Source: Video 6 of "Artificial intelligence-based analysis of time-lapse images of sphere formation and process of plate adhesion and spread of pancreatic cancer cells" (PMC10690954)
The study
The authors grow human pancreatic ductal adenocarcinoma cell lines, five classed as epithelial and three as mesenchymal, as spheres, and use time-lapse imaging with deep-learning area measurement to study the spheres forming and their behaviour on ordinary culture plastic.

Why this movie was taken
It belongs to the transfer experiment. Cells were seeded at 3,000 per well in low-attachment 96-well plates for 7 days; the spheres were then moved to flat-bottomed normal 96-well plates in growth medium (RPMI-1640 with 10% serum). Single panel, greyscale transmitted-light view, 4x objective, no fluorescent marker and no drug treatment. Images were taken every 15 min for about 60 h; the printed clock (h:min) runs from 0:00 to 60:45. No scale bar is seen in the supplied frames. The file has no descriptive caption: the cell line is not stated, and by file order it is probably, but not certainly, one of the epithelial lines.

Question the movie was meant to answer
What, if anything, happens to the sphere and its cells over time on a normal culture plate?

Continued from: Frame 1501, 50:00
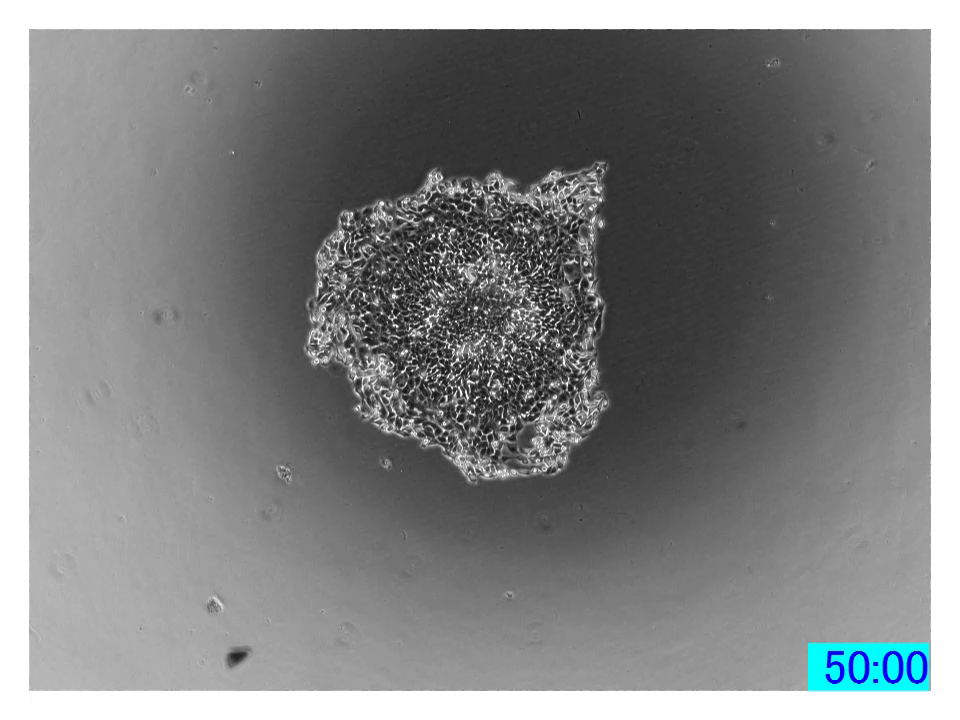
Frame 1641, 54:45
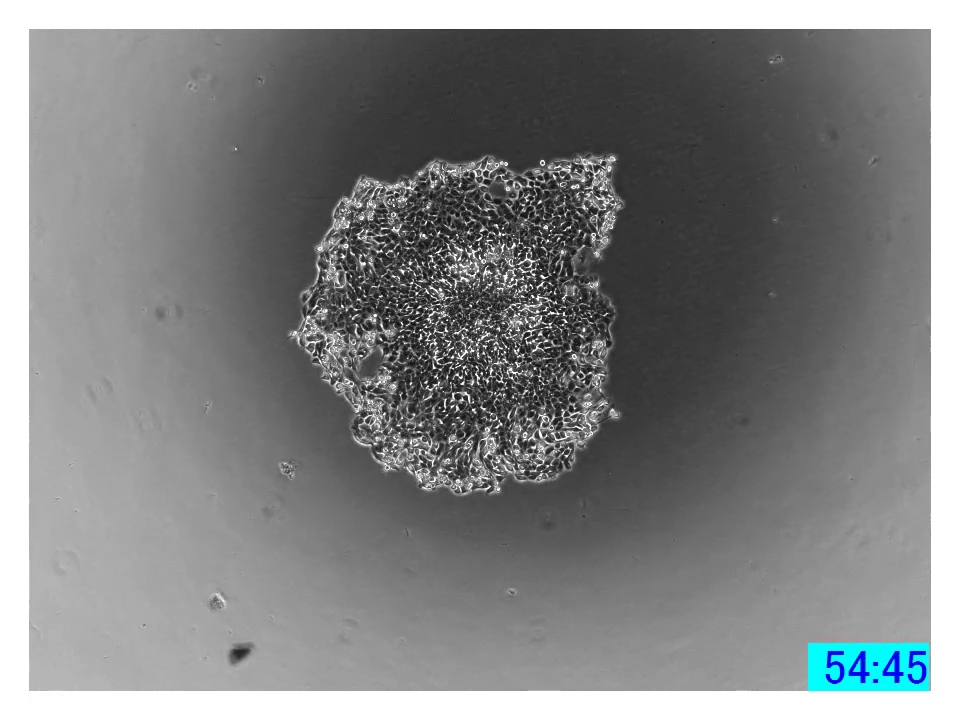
The sheet keeps expanding while its rim tears and repairs itself. Its footprint has grown by roughly 15 to 20%, and the gap behind the lower lobe had filled by 50:45, which suggests that follower cells can crawl in or be pulled together once the strain eases. That makes lasting cell loss there less likely.

Behind the nearly straight flank, the pale patch is probably one greatly flattened cell, about three times as wide as its neighbours. The thin bridge of rim cells outside it opened in places from about 51:30 and had parted by about 53:30, leaving a notch that exposes this cell, probably as sectors on either side pulled away. It may be staying spread across strained ground that smaller neighbours have left. Holes that do resemble bare plastic appeared on the opposite flank, first faint near 53:45, and behind another stretch of rim, so weak junctions are probably widespread near the edge.

The separated pair did not escape: an outgrowth of the sheet reached it at about 52:30 and had taken it in by 54:45. The leading corner has broadened from a point into a block, and the centre now shows a finer mesh of cell borders, consistent with further thinning.

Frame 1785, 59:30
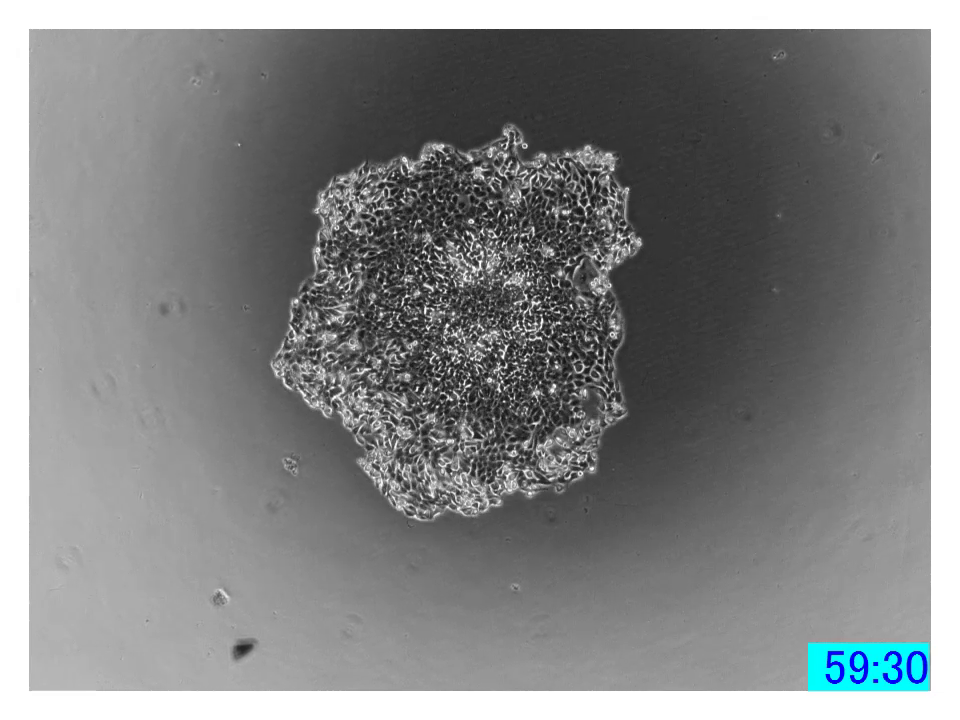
The sheet keeps expanding as one body, and its cells close old tears as others open. Its footprint has grown by about 20%. The holes on the opposite flank and behind the upper rim had filled by about 56:15, so followers can re-cover bare plastic within an hour or two, by crawling in, being drawn together, or both, the two routes known from other epithelia (PMC4510701). In the straighter side's notch, the very flat cell now shows small dark spots, probably nuclear, which supports a living, spread cell rather than an empty gap. Rim cells nearly met across the notch by 55:45, parted again by about 56:15, and had sealed it from about 57:00, enclosing the flat cell. A new hole behind that side's lower corner became clear by 58:45 and is enlarging, probably because the advancing corner is straining weak junctions.

Near the healed hole, a point on the opposite flank has broadened into a crowded lobe, while a narrow finger has grown from the upper rim since about 56:15. Both remain joined to the sheet. The centre changed little. So far, cohesive collective spreading dominates over single-cell dispersal, a pattern compatible with an epithelial line but not proof of one.

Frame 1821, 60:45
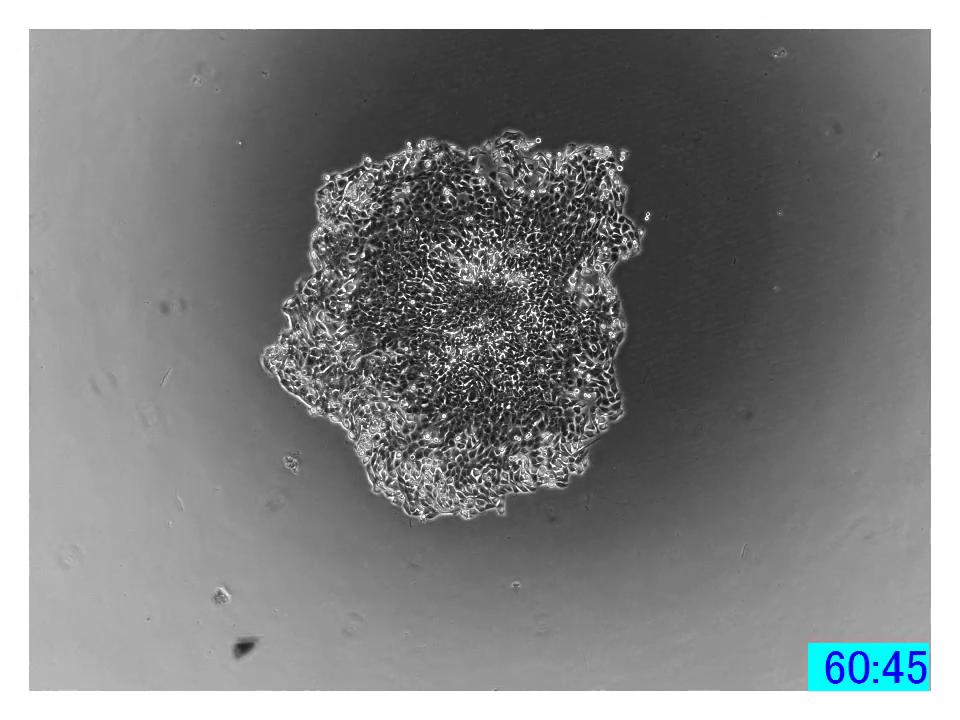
The sheet ends the movie still joined and still mending its edge. The hole behind the straighter side's lower corner stopped enlarging and was largely filled by about 60:15. Farther up that side, the broad flat cell is being overlain or crowded by bright rounded cells and is no longer distinct by the end. Followers can thus re-cover plastic in under an hour, probably by crawling in, being drawn together, or both. Meanwhile the finger on the upper rim has blunted and broadened, and from about 60:00 a gap opened beside its base among loosened cells, so its advance probably strained weak junctions.

The opposite corner moved slightly outward, but overall growth over this short interval is only about 3%. A pair of rounded cells now sits just outside the upper corner of the straighter side; crawling, detachment and drift can't be separated. Paired bright cells within the sheet could be recent divisions or dying cells.

Over 60 h, the sphere became a broad, flattened sheet with roughly forty times its starting footprint. Substrate adhesion evidently overcame the sphere's rounding tension without abolishing cell-cell cohesion.

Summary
Spreading depends on a contest between cell-cell cohesion and actin tension, which keep the sphere round, and probably integrin-based grip and lamellipodial pull on the plastic. The sphere stayed compact for about four hours; a thin border then appeared by 4:45 as the dense body itself widened. By 9:00-9:15 there was a clear skirt of flattened cells. The skirt formed a full ring by 14:00, and by about 18:00 the stacked body was blurring into it, probably as cells descended and intercalated. Multicellular lobes led the edge by 29:45, and lagging sectors later caught up. A loose chain of cells was drawn back into the sheet by 37:30. From about 41:45, gaps opened behind the rim, and many refilled within an hour or two. By 60:45 the sphere had become one broad sheet, roughly forty times its starting footprint. Its patterned centre suggests that flattening was incomplete. Early growth came mainly from flattening and movement; division may have contributed substantially later.

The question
The movie answers it clearly for this one sphere: on normal plastic it attaches, collapses and spreads as a cohesive sheet, with little shedding of single cells. The contrast between 0:00 and 9:15 shows the onset, 29:45 shows uneven collective advance, and 50:00 and 60:45 show a large joined sheet with a loosened rim. The biological cause is only partly answered. Adhesions, junctions and forces are unlabelled, and cell height, viability and division were not measured. One sphere without a stated cell line cannot show how general this is. Two companion movies (Video7, Video8; lines not stated) suggest it is not universal: a dark stacked core persists to 60:45 in both, and in Video8 many cells leave it separately.

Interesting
1. Rim cells became bright and loosely packed while interior cells stayed tightly packed (50:00, 60:45). I am fairly sure of the pattern; partial epithelial-mesenchymal transition is only one guess, and strain or low density could also produce it. Staining E-cadherin, vimentin and paxillin from rim to centre would test this.

2. Gaps opened behind the advancing edge and many closed again (41:45-60:45). The opening and filling are clear, but whether cells crawl in or are pulled together is not. One apparent gap on the straight flank (50:00-60:15) was probably a single, very flat cell, about three times as wide as its neighbours. Sparse cell labelling with traction force microscopy, plus Rac or myosin inhibition, could separate these.

3. Growth had two phases. The footprint's hourly growth fell from about 17% at 6:00-9:00 to about 4% by 22:00-30:00, while the edge slowed by more than a third. From about 30:00 the footprint kept growing at a nearly constant 3.5% per hour, doubling in about 20 h, so the edge sped up again. I am fairly sure of the measurement. Steady proportional growth would fit cell division taking over from the emptying stack, but faster rim motility or continued thinning could also give it. Nuclear tracking with and without a division blocker would test it.

